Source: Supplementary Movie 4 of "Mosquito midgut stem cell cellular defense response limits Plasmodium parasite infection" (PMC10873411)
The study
The authors examine how progenitor cells (stem cells and enteroblasts) of the midgut of the mosquito Anopheles stephensi behave during infection with the rodent malaria parasite Plasmodium berghei. Oocysts are the parasite stage that grows under the basal lamina of the midgut epithelium.

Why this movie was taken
It is live confocal imaging of an infected female, 14 days after infection, shown from the side; Movie 3 is the top view at the same time point. Females had a second blood meal to distend the gut; legs and heads were removed and the midgut was imaged through the transparent abdominal cuticle. Red: tdTomato, driven by the HP10 GAL4 enhancer trap, marks midgut progenitors (the line also labels hemocytes). Green: GFP made by the parasite, marks oocysts. Single panel; lumen and basal sides are not labelled. Z-stacks had 1 µm steps. The printed clock runs from 0 to about 12 h over 145 frames, about 5 min apart; the methods state 10 min. Scale bar 20 µm.

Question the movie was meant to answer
How do midgut progenitors and oocysts behave relative to each other over several hours in a living mosquito?

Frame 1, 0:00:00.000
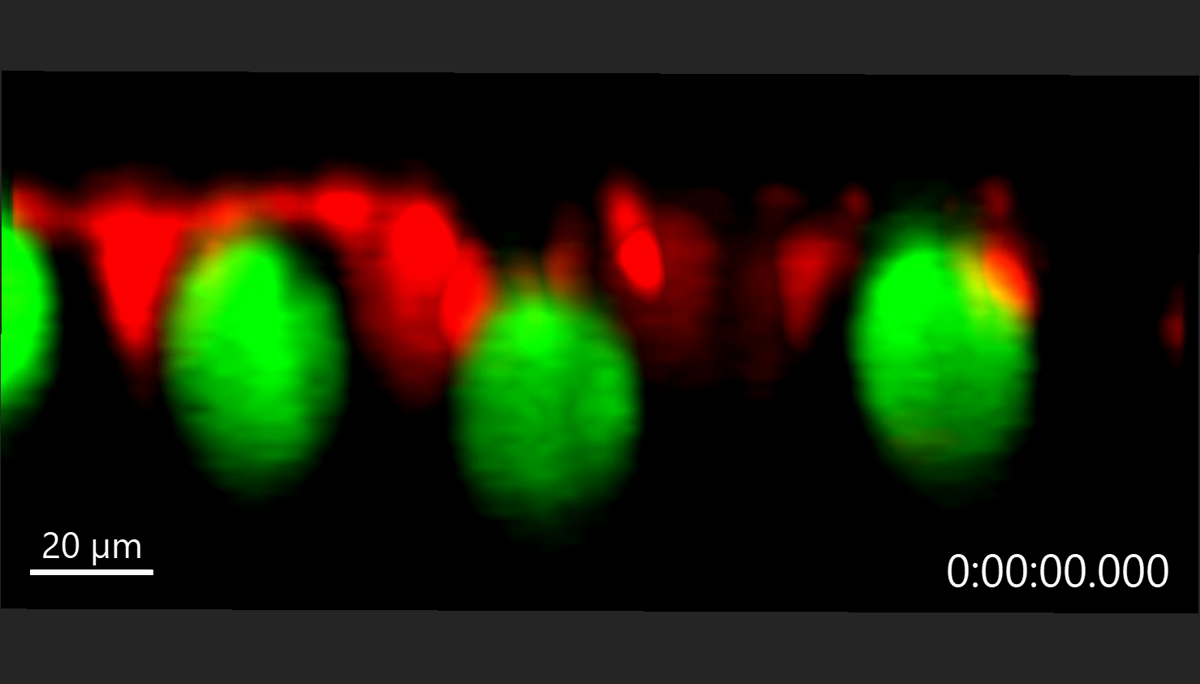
The mosquito midgut is a single layer of absorptive enterocytes on a basal lamina, with muscle and hemolymph outside and the blood meal inside. Stem cells lie basally among the enterocytes; they renew themselves and produce enteroblasts, which enlarge and integrate as new enterocytes to replace damaged ones. *Plasmodium* ookinetes cross this layer and settle beneath the basal lamina as oocysts, which grow for days and then make sporozoites. The movie asks whether progenitors ignore, move around or engage these long-term occupants.

At this start, three whole GFP-positive oocysts and part of a fourth sit among tdTomato-positive progenitors. Each is about 30 µm wide, consistent with well-grown oocysts; their greater depth may partly be axial blur. Progenitors already lie against them: one caps the flank of the farthest whole oocyst, and others form a band over another. Where the signals overlap, the cells may simply be stacked in depth.

Several progenitors are wedges, broad along the aligned edge and tapering away. That suggests this edge is basal and the tips point toward the lumen, though the sides are unlabelled. Dim, taller cells between the middle and farthest oocysts are probably enteroblasts or young enterocytes keeping residual tdTomato. Hemocytes also carry the label, so identity rests on shape and position.

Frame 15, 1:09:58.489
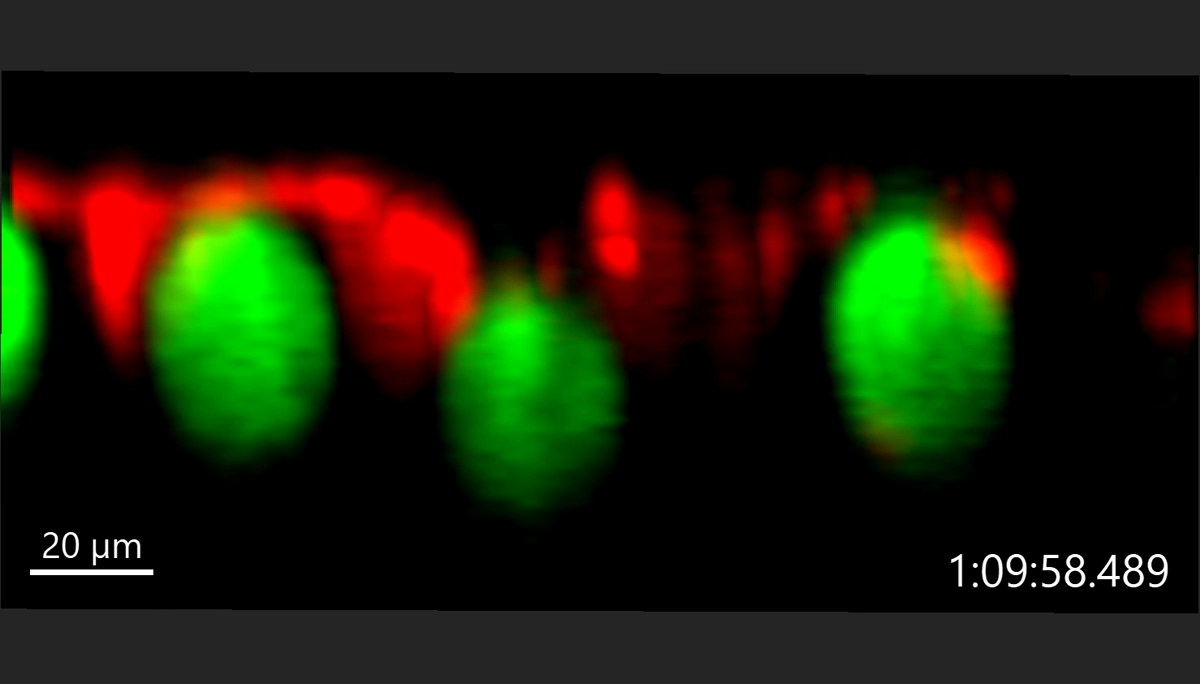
A progenitor between the middle and farthest oocysts appears to reach along the presumed basal edge toward the farthest one. For about 45 minutes it keeps its wedge shape, with its broad end leaning toward the parasite. By 1 hour it has narrowed and a faint strand spans the gap, and ten minutes later a brighter tdTomato-positive body sits at the oocyst's shoulder, roughly 10 µm away. This is probably a protrusion filling with cytoplasm, by actin-driven extension along the basal lamina. A second cell sliding in from another depth, or a division, could look similar, and the small spot already there may be part of the same cell.

The existing contacts persist: the farthest oocyst's cap stays on its flank as the whole tissue shifts, so cell and parasite travel together, which argues for stable apposition. The bright progenitor beyond the middle oocyst becomes more upright. The oocysts keep their size and shape, suggesting that the movement belongs to the host cells. The middle one loses about a quarter of its GFP while its neighbours lose less than a tenth; with its outline intact, a small shift in depth is as likely as harm.

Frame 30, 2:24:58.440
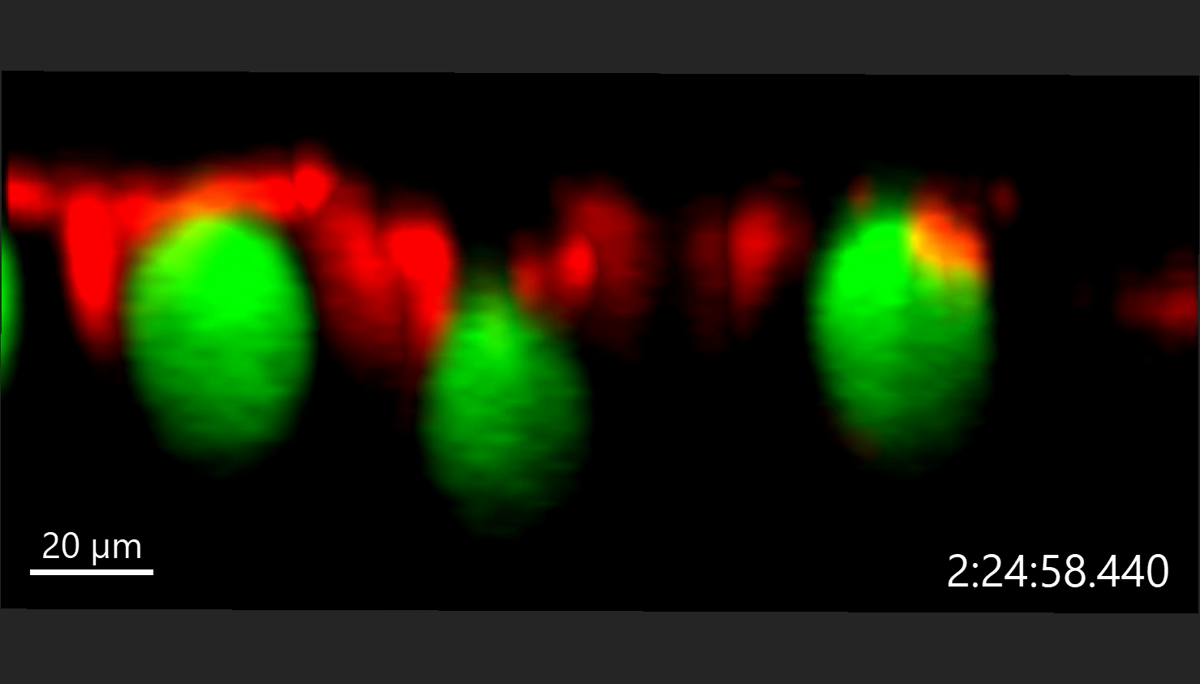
A progenitor beside the middle oocyst is remodelling toward it, while the reach toward the farthest oocyst proves short-lived. Beside the middle oocyst, the tdTomato-bright lower lobe of the upright cell stays compact and moves about 3 µm closer relative to the parasite, while its upper lobe dims and merges with the dimmer cell behind. The small tdTomato-positive profile at the oocyst's shoulder brightens, and by 2:25 the two nearly join. This is probably a progenitor extending or shifting cytoplasm toward the oocyst. The oocyst's basal half narrows by 3-4 µm over the same time, so the parasite may be yielding to its neighbours, though a changing optical section could contribute.

The body at the farthest oocyst's shoulder is nearly gone ten minutes later, leaving a dim stub, so the reach was either an extension that withdrew or a motile cell that moved on. A larger, pointed body then lies outside the wedge at 1:35, rounds up by 1:50 and is absent by 2:00. It never joins that oocyst, and a motile progenitor or a passing hemocyte fits it best. The farthest oocyst's cap and the band over the first persist, so stable contacts coexist with mobile cells.

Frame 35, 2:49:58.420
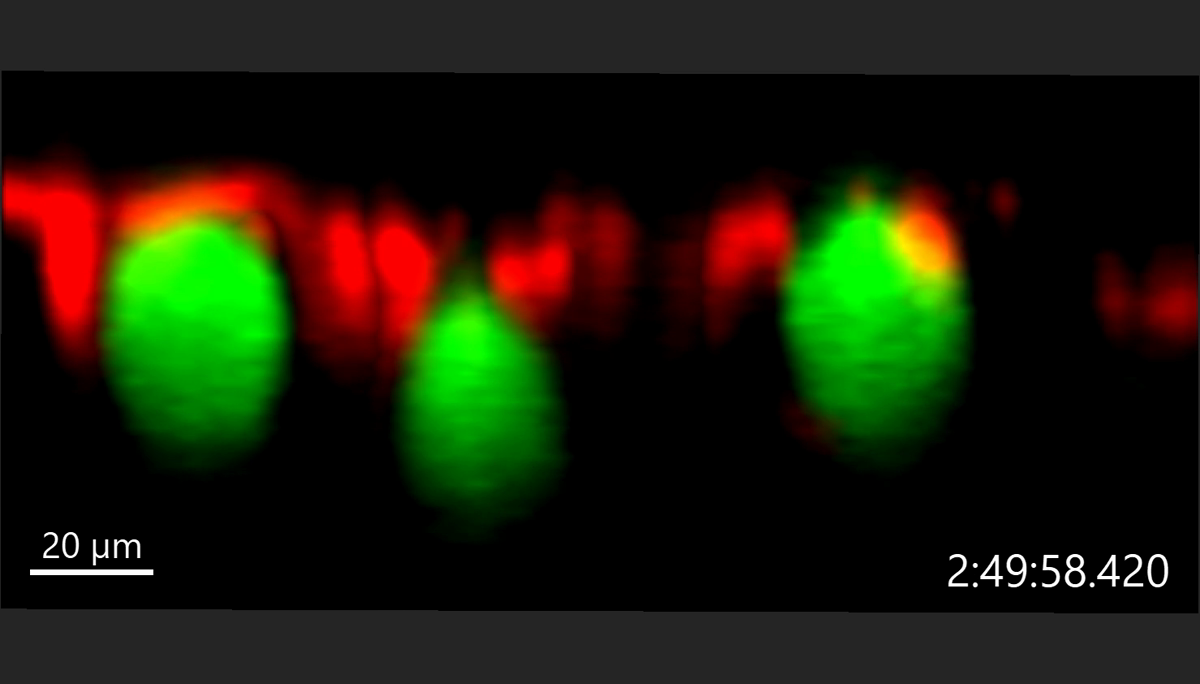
Small tdTomato-positive cells are now travelling over the outer face of the tissue while progenitors beside the oocysts tighten their contacts. A rounded body, about 6-8 µm across, leaves the band over the first oocyst, stretches out by 2:30, rounds up, and by 2:40 sits on the upright cell before the middle oocyst. It covers roughly 16 µm in 15 minutes, then is largely gone by 2:45. A dimmer body crosses the middle oocyst's tip in the opposite direction. Opposed paths argue against drift of the whole tissue, and their speed, small size and position outside the presumed basal edge suggest hemocytes crawling over the midgut; motile progenitors remain possible. The pointed body I noted earlier near the farthest oocyst probably belongs to this class.

The deeper wedges stay put. The two tdTomato lobes at the middle oocyst's shoulder have joined, supporting the idea of a progenitor spreading cytoplasm there. The progenitor before the farthest oocyst shifts its bright end to that parasite's edge, mostly after 2:40, perhaps a new contact.

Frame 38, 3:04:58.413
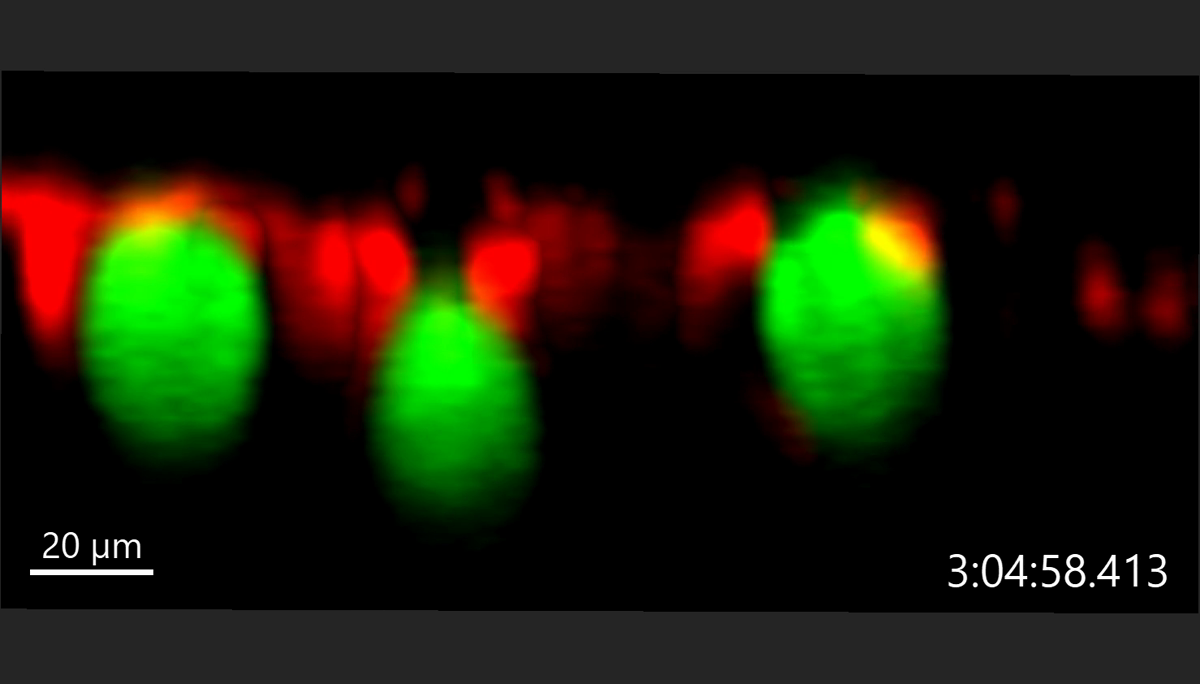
The progenitor beside the middle oocyst is drawing itself together against the parasite. Its two tdTomato-positive lobes fuse into one compact body by 3:00, and the far lobe pulls in while the near edge keeps its place on the oocyst's shoulder. Actin-myosin contraction of the cell rear could do this, so I would now call it consolidation of a contact rather than the spreading I suggested earlier; two cells overlapping in depth remain possible.

On the outer face, a faint streak over that oocyst's tip at 2:55 is replaced within five minutes by two small bodies, about 13 µm apart, which then largely hold their places. One stretched cell, a division or two cells crossing could all explain this. Another small body beyond the farthest oocyst stays put while the tissue slides about 4 µm beneath it, so it is probably not anchored to the gut, perhaps a hemocyte on the body wall.

The band over the first oocyst dims, suggesting that some covering cells have thinned or left. The farthest oocyst keeps its cap and its neighbouring contact.

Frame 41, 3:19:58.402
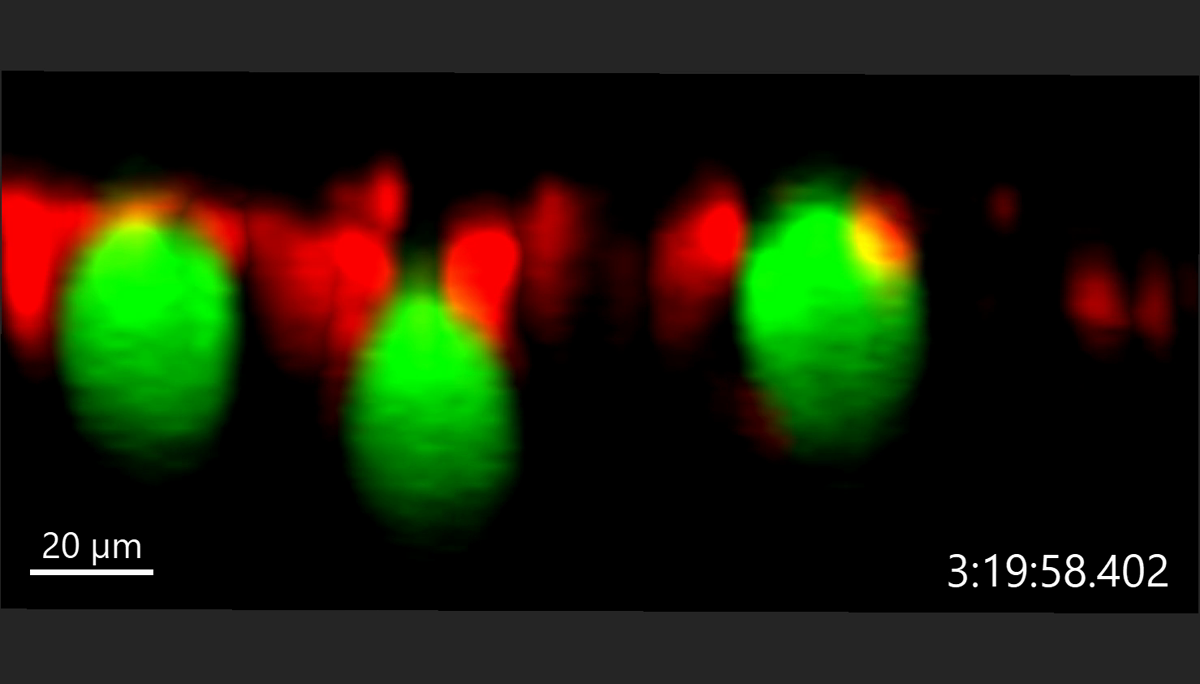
The progenitors on both sides of the middle oocyst are now settling along its flanks. The one on the far side, compact at 3:05, thickens and lengthens down the parasite's curved surface by 3:20, so the drawing-in I noted earlier was probably one phase of reshaping around the oocyst, not a final consolidation. On the near side, two tdTomato-bright lobes merge into one mass, and a tail along the oocyst brightens. Cytoplasm flowing into actin-supported extensions could explain both; cells overlapping or changing depth remain possible. The contacts hold while oocysts and neighbouring progenitors slide together by about 4 µm. The middle oocyst's GFP, about a third below its starting level at 2:25, has fully recovered, so that dip was not lasting damage.

Of the two small outer bodies, one is no longer distinct by 3:10; the other brightens by 3:15, then touches the near progenitor and gains a dim extension away from the oocyst. This weakens the division idea and fits one stretched cell, perhaps a hemocyte, gathering itself and spreading again. The isolated body beyond the farthest oocyst again stays almost fixed, supporting its lack of attachment to the gut.

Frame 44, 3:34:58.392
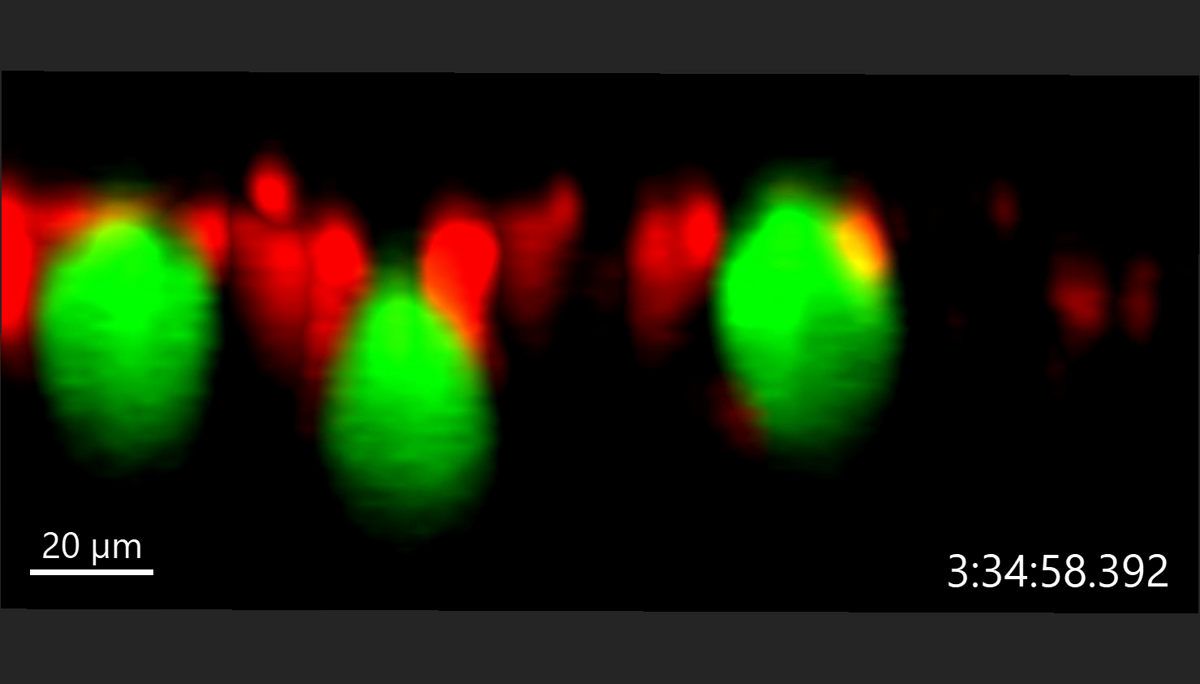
A small tdTomato-positive cell crawls along the outer face, away from the middle oocyst and toward the first. The dim extension noted earlier now reads as its leading edge. It lengthens by 3:25 and still points forward at 3:30; by 3:35 the bright body occupies roughly the place it had reached, now compact. Relative to the sliding tissue, the cell covers about 15 µm in 15 minutes, fastest in the last five. Protrusion followed by body translocation suggests actin-driven crawling, probably by a hemocyte, though a motile progenitor remains possible.

Its departure leaves the near progenitor and its tail along the middle oocyst in place, so their contact was passing. The far-side progenitor and the farthest oocyst's cap also hold.

Beyond the middle oocyst, a dim progenitor's outer end extends several micrometres toward the farthest oocyst, or a second small cell is emerging over it. The mass beside that oocyst resolves into two lobes, the brighter still touching it: perhaps two overlapping cells separating.

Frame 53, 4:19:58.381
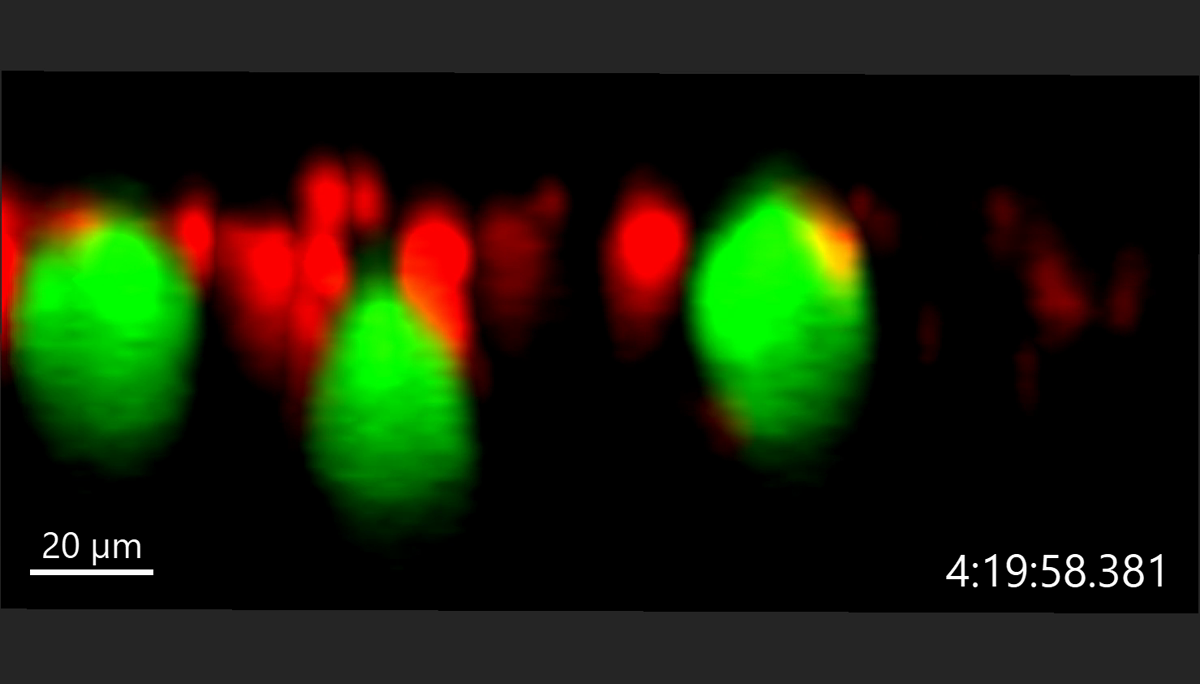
The small outer-face cell now reverses and crawls back toward the middle oocyst, meeting a second tdTomato-positive body there. It barely moves until 3:50, when a faint extension points back along its route. By 4:00 it is stretched, and a second body sits over the oocyst's tip. The first cell's bright bulk follows, covering about 12 µm relative to the tissue, while the second body stays near the tip; by 4:20 they touch. Extension followed by the cell body again suggests actin-driven crawling, and the back-and-forth path resembles a patrolling hemocyte. The second body may be another cell or the first one's leading end, so I would not call this division.

Before the farthest oocyst, the two lobes have fused into one compact mass whose bright centre lies a few micrometres farther from the parasite. I would therefore withdraw my suggestion of separating cells; one progenitor redistributing cytoplasm fits better, though overlap remains possible. The middle oocyst's far-side progenitor and the farthest oocyst's cap hold, so these contacts outlast the outer traffic.

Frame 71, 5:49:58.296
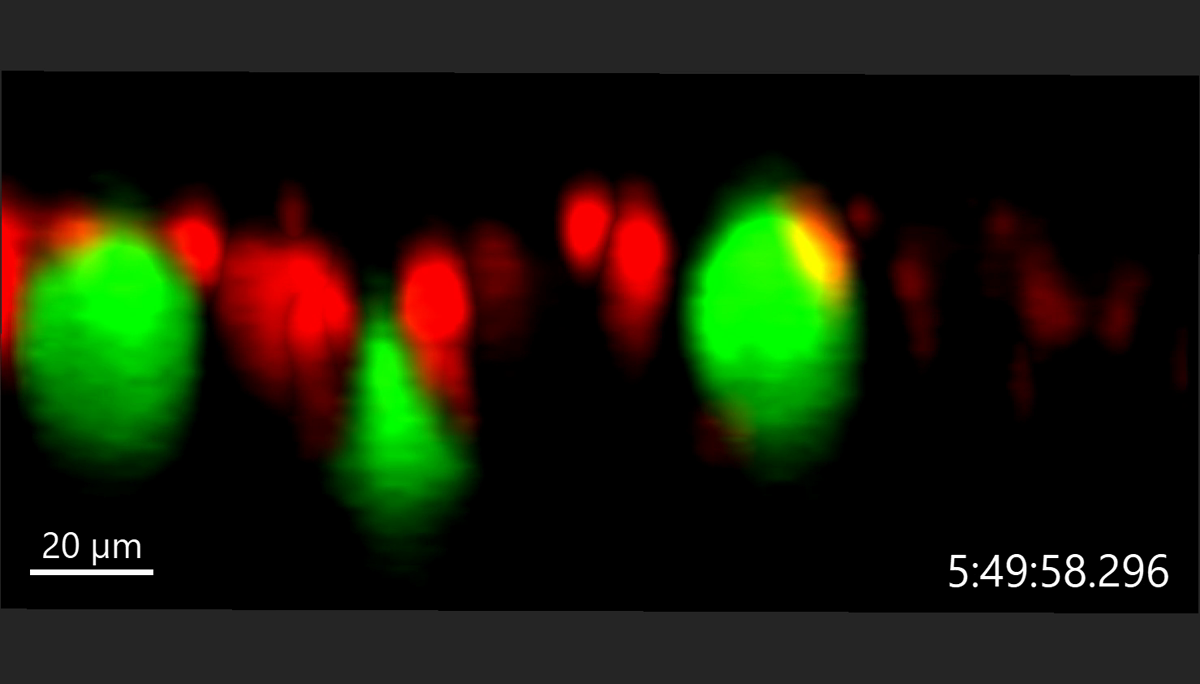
The middle oocyst abruptly changes shape and loses GFP between progenitors that keep hold of it. Already tapered, it keeps its outline until 4:40; by 5:00 its basal half has narrowed from about 20 to 12 µm, forming a neck, its tip has receded about 4 µm and its inner end reaches slightly deeper. In those 20 minutes roughly a third of its GFP goes; the signal then holds until about 5:30 and fades again. The other oocysts hardly change, so whole-field bleaching or focus loss is unlikely. The matching top view shows the same drop with the parasite still in place, which argues against rotation or a changed optical section. Squeezing by progenitors, or capsule damage with loss of GFP-filled cytoplasm, could do this; no GFP spill is visible.

The far-side progenitor sinks about 4 µm in the same 20 minutes and little afterwards, its tail following the parasite, while the near-side tail becomes clearer. They may be filling vacated space as much as pushing.

The two outer bodies part in opposite directions by 4:35, so they were separate cells. One reaches the oocyst's tip at 4:40-4:45, as the neck begins to form, then withdraws about 18 µm by 5:05; its role is unclear. From 5:20, another small body moves roughly 12 µm to the progenitor before the farthest oocyst, consistent with hemocyte-like traffic. The farthest oocyst's cap persists.

